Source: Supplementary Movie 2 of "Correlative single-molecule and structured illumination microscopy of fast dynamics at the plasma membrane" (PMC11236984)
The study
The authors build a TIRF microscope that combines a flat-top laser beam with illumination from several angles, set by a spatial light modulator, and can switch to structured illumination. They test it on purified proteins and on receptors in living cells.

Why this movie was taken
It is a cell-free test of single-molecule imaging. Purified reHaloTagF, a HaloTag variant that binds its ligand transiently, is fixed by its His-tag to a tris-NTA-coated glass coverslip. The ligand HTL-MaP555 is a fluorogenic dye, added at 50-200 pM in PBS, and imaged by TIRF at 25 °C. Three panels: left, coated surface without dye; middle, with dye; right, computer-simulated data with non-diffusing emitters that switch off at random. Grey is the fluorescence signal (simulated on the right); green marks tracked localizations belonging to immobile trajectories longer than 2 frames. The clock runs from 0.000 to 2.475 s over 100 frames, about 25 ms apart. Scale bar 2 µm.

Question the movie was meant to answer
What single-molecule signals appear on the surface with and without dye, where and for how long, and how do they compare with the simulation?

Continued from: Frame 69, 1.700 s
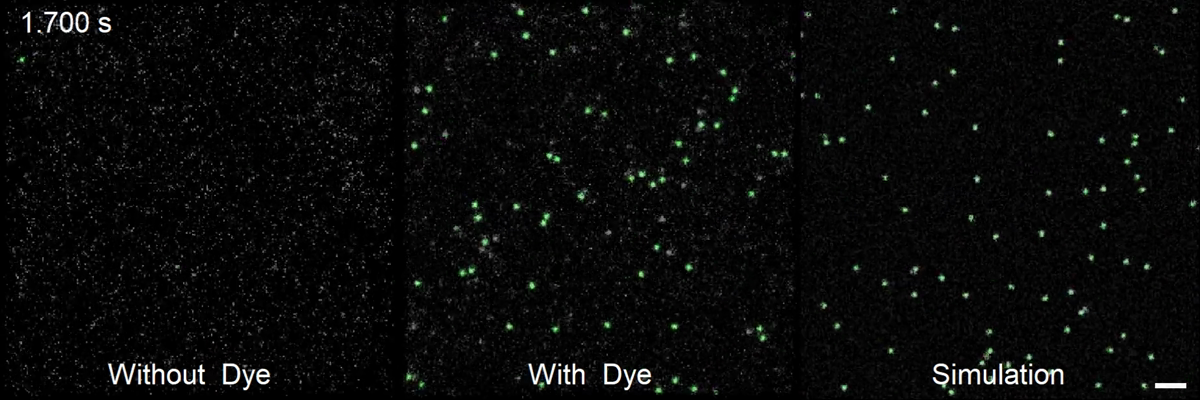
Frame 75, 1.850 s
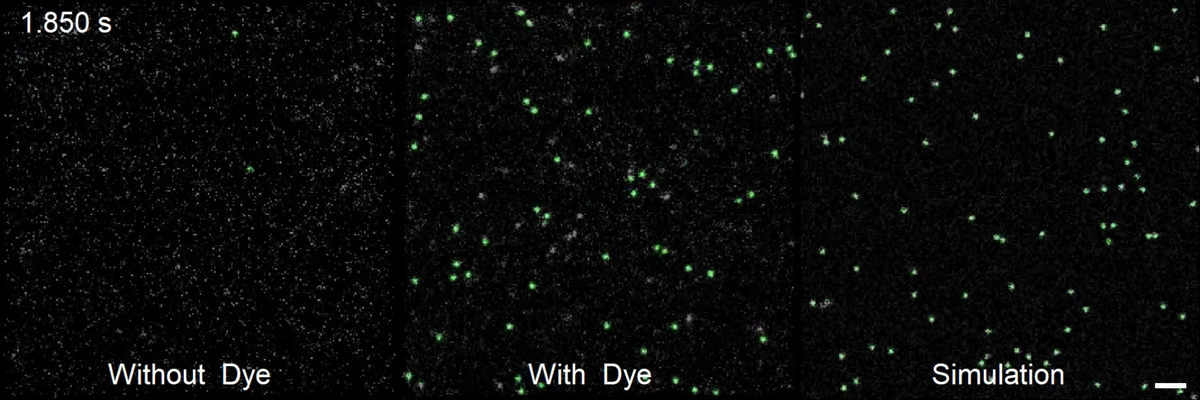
The reHaloTagF surface stays near steady state, with roughly 55 to 60 emitters tracked, and one compact group shows that its members turn over singly. Of four dyes within about 2 µm, three stay lit in place for the full 150 ms, although one falls out of tracking for a single frame. The fourth is lost after 1.750 s, and a newcomer lights up about a micrometre away at 1.825 s, probably on a different protein.

Elsewhere one of a close pair drops out of tracking while faintly lit, as a new dye appears less than a micrometre away. Another emitter is tracked for about 100 ms, then glows dimly at the same position.

The simulation also contains close emitters that stay lit with at least one untracked, which supports crowding as a tracking limit that needs no special dye chemistry. Without dye, the earlier site is gone by 1.750 s, and two distant sites then last 50 to 75 ms or more.

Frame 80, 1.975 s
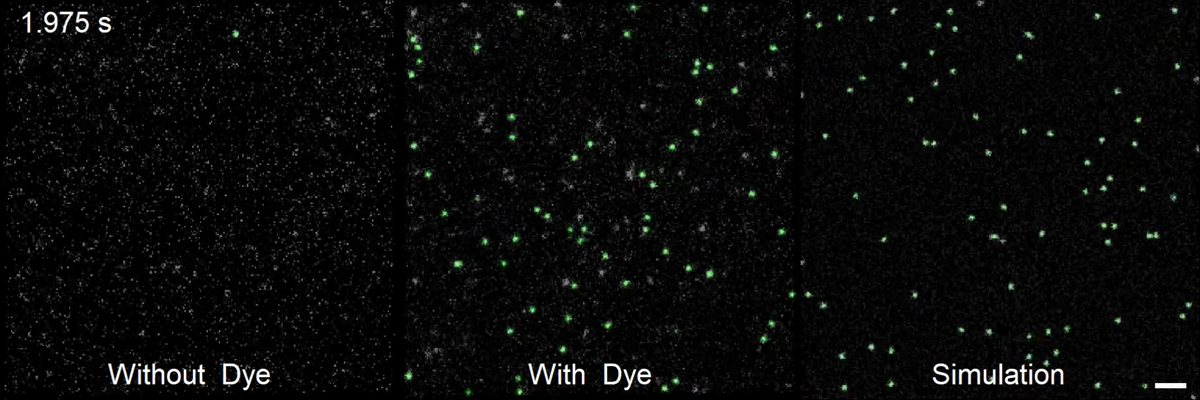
The reHaloTagF surface holds near steady state, with about 60 emitters tracked, and the dye-free surface offers a useful warning about repeats. There, one of the two earlier sites drops out of tracking by 1.875 s and is tracked again at the same position from 1.950 s. The same spot was also lit in the first 0.3 s and again near 0.6 s, so this is probably one fixed impurity blinking. Since a site can light up repeatedly without dye, repeated emission from one spot is not by itself proof that a protein has bound a second dye.

With dye, a pair about 0.7 µm apart stays lit in place for the full 125 ms. About 2 µm away, a newcomer tracked from 1.875 s gains a neighbour at 1.925 s, then dims out of tracking as two more light up, leaving three tracked within about a micrometre. The compact group of four is down to two tracked members beside a dim, broad glow. Chance turnover on separate proteins still explains these changes. Simulated emitters also keep switching in place.

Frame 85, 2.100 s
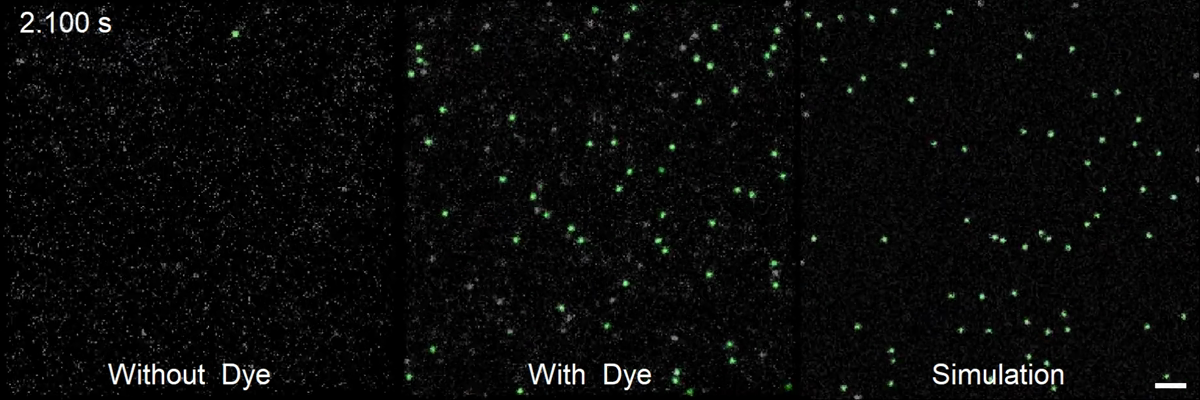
The reHaloTagF surface stays near steady state, with about 55 emitters tracked against 60, while dyes arrive and go dark one at a time. An established pair about 0.8 µm apart gains a neighbour at 2.000 s and another at 2.050 s, making four in a chain under 2 µm long, probably on separate proteins. By 2.100 s two of the four fall out of tracking but still glow faintly in place, so their tracks end before their light does. The trio noted earlier loses one member by 2.000 s, while the other two hold position throughout.

A broad signal beside another pair stays in place for three frames, then becomes a tracked emitter at 2.050 s, again suggesting a bound dye that the tracking initially missed.

A simulated gathering of about seven emitters also thins sharply, so random switching alone can empty a neighbourhood. Without dye, the single site that had returned stays tracked for the full 125 ms, longer than many dye-dependent spots.

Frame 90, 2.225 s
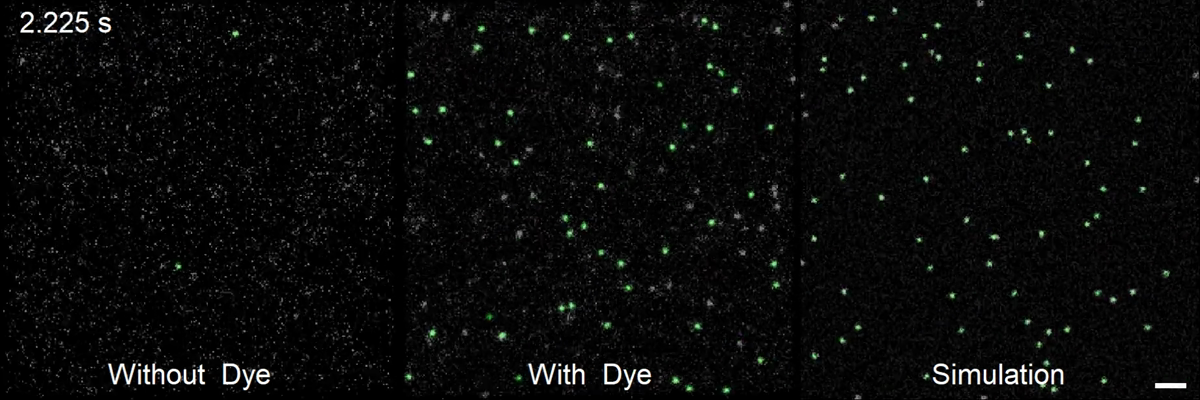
The reHaloTagF surface keeps exchanging dyes near steady state, with roughly 50 emitters tracked against 55, a dip small enough to be chance. One dye stays lit for the full 125 ms while its partner about 0.9 µm away is lost by 2.175 s. By 2.225 s a new emitter lies on the survivor's other side, probably on a different protein. Elsewhere, two further pairs each lose one member while the other holds position. A newcomer tracked from 2.125 s stays lit to the end, yet another that starts in the same frame lasts only about 75 ms, so dyes that appear together differ in lifetime.

A third pair drops out of tracking at 2.150 s but leaves dim light until about 2.175 s, so its tracks end early.

Without dye, the returned site has now been tracked for about 275 ms, and a second joins it from 2.150 s, so long emission still cannot prove binding. Simulated emitters also form and lose chance groups without moving.

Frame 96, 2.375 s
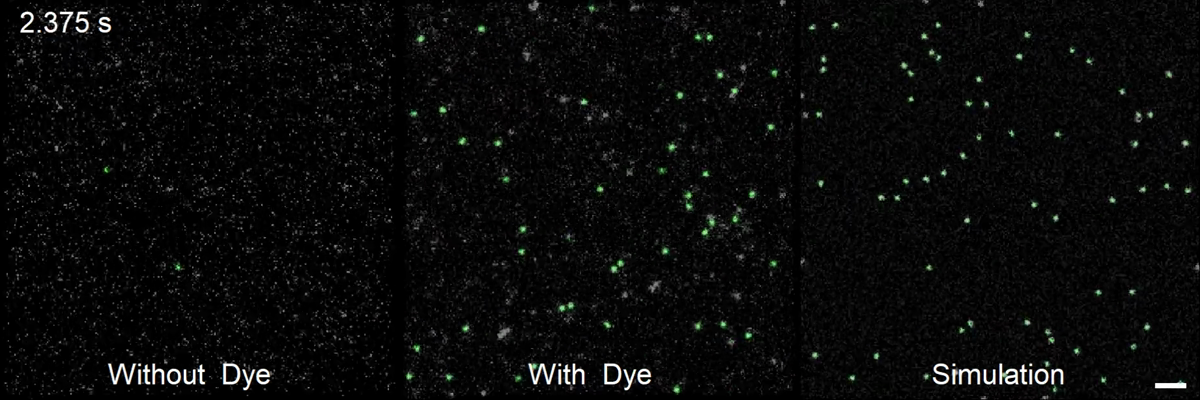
The reHaloTagF surface keeps exchanging dyes near steady state, with about 45 emitters tracked against 50, a small dip that chance can explain. A close trio goes dark one member at a time, at 2.275, 2.300 and 2.375 s, again fitting independent losses. About 9 µm away, two emitters about 0.8 µm apart become tracked at 2.250 s where dim light already glowed. In the same frame an established dye less than 2 µm from them gains a partner, and all four hold position to the end, so dyes on neighbouring proteins can also persist together.

One dim signal stays in place untracked for about four frames before being tracked at 2.375 s, so its track starts late.

Without dye, the site that joined at 2.150 s vanishes for one frame at 2.300 s and returns in place, probably blinking or missed; the longer-held one goes dark after 2.250 s, and two brief sites appear in turn. Seven simulated emitters happen to line up over nearly 8 µm, so even striking patterns can arise by chance.

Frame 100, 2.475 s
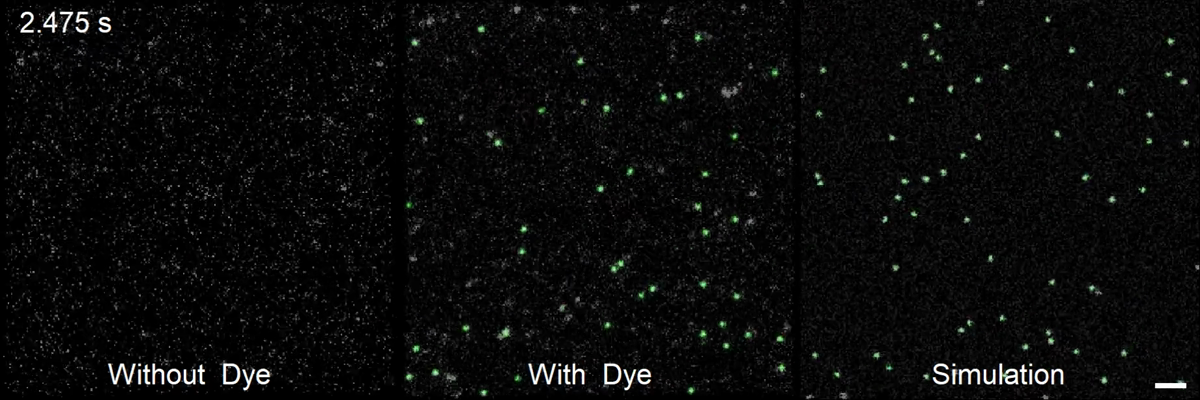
The reHaloTagF surface ends with just over 40 dye emitters tracked, little changed over this interval, against none without dye. There, three sites are tracked by 2.400 s and lost by the end, so dye clearly accounts for most signal. The count has slid from about 60 since 1.975 s, but it was equally low at 1.025 s and recovered, and the simulated count falls from about 70 to 55 over the same final stretch, so chance is enough; slow loss such as bleaching is not excluded.

Exchange continues. A pair about 0.7 µm apart first loses one partner to dim, untracked light, then both are dark at 2.475 s, as a newcomer appears about 0.6 µm away, probably on another protein. Some newcomers are tracked on the last frame alone, so the tracking probably used frames beyond this clip.

A few emitters barely turn over. One has been tracked in every frame since 0.000 s, and three more stayed lit for about 2.4 s with brief tracking gaps, whereas a typical dye track lasts about 125 ms. They probably belong to a separate class, such as firmly stuck dye or impurity. Fixed molecules switching off randomly therefore reproduce most of the pattern, without identifying unbinding, bleaching or blinking.

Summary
Glass-anchored reHaloTagF is expected to bind HTL-MaP555 reversibly, and the dye fluoresces mainly when bound, so each binding should light a fixed spot. With dye, about 45 emitters are tracked at 0.000 s, an undercount caused by the track-length rule, and about 75 at 0.125 s. The count stays near 70 until about 0.5 s, falls to just over 40 at 1.025 s, recovers to about 60 and ends just over 40. Simulated counts also swing, between about 55 and 80, so chance may explain much of this; slow early loss is possible. Individual dyes keep appearing and going dark at fixed positions. A typical track lasts about 125 ms, but one emitter is tracked throughout and three more stay lit for about 2.4 s. Close neighbours usually switch independently, and local groups form and empty, as between 1.450 and 1.700 s. Emitters have a neighbour within 1 µm no more often than random placement predicts. Tracks often start late or end while light remains, for example around 0.625 and 2.100 s. Without dye, zero to four sites are tracked per frame, at fewer than 20 fixed places, several of which relight.

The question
Partly. The movie clearly shows that most signals require dye: dozens of fixed, scattered emitters are tracked with it against zero to four without, as at 0.625, 1.325 and 2.475 s. Tracks run from the 75 ms minimum to the whole 2.5 s, but interruptions prevent a reliable dwell-time distribution. The simulation matches in density, immobility and turnover. Its emitters typically stay lit longer, about 200 ms, while the real data add the few near-permanent emitters and more dim, broad, untracked light. One random switch-off rate therefore fits most real tracks but not that minority, and choosing immobile trajectories favours the match. No panel shows dye on protein-free glass, so specific binding is unproven, and unbinding, bleaching and blinking remain unseparated.

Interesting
1. Tracked dyes outnumber expectation for free solution. In a field about 25 µm wide, 200 pM would put roughly eight molecules within an assumed 100 nm TIRF depth, yet 40 to 75 are tracked. This suggests surface capture, moderately surely, but not specificity. Test dye on protein-free tris-NTA, with excess unlabelled ligand and across dye concentrations.

2. Some sites with dye relight more often than chance overlap predicts. One lights six times, for three to five frames each at similar brightness, with dark gaps of about 0.1 to 0.65 s. A related reversible MaP555 ligand binds its HaloTag mutant at about 10^7 per molar per second (PMC9912333); at that rate 200 pM dye would reach a given protein only every several hundred seconds. Blinking or a sticky spot is therefore likelier than rebinding, unless reHaloTagF binds far faster. Test whether dark intervals shorten with more dye; blinking intervals should not.

3. The near-permanent emitters, at least four, could be dye stuck to glass, an impurity or protein that has lost its exchange. Confidence is low. Wash out the dye, or add excess unlabelled ligand: exchanging spots should disappear while stuck ones remain.

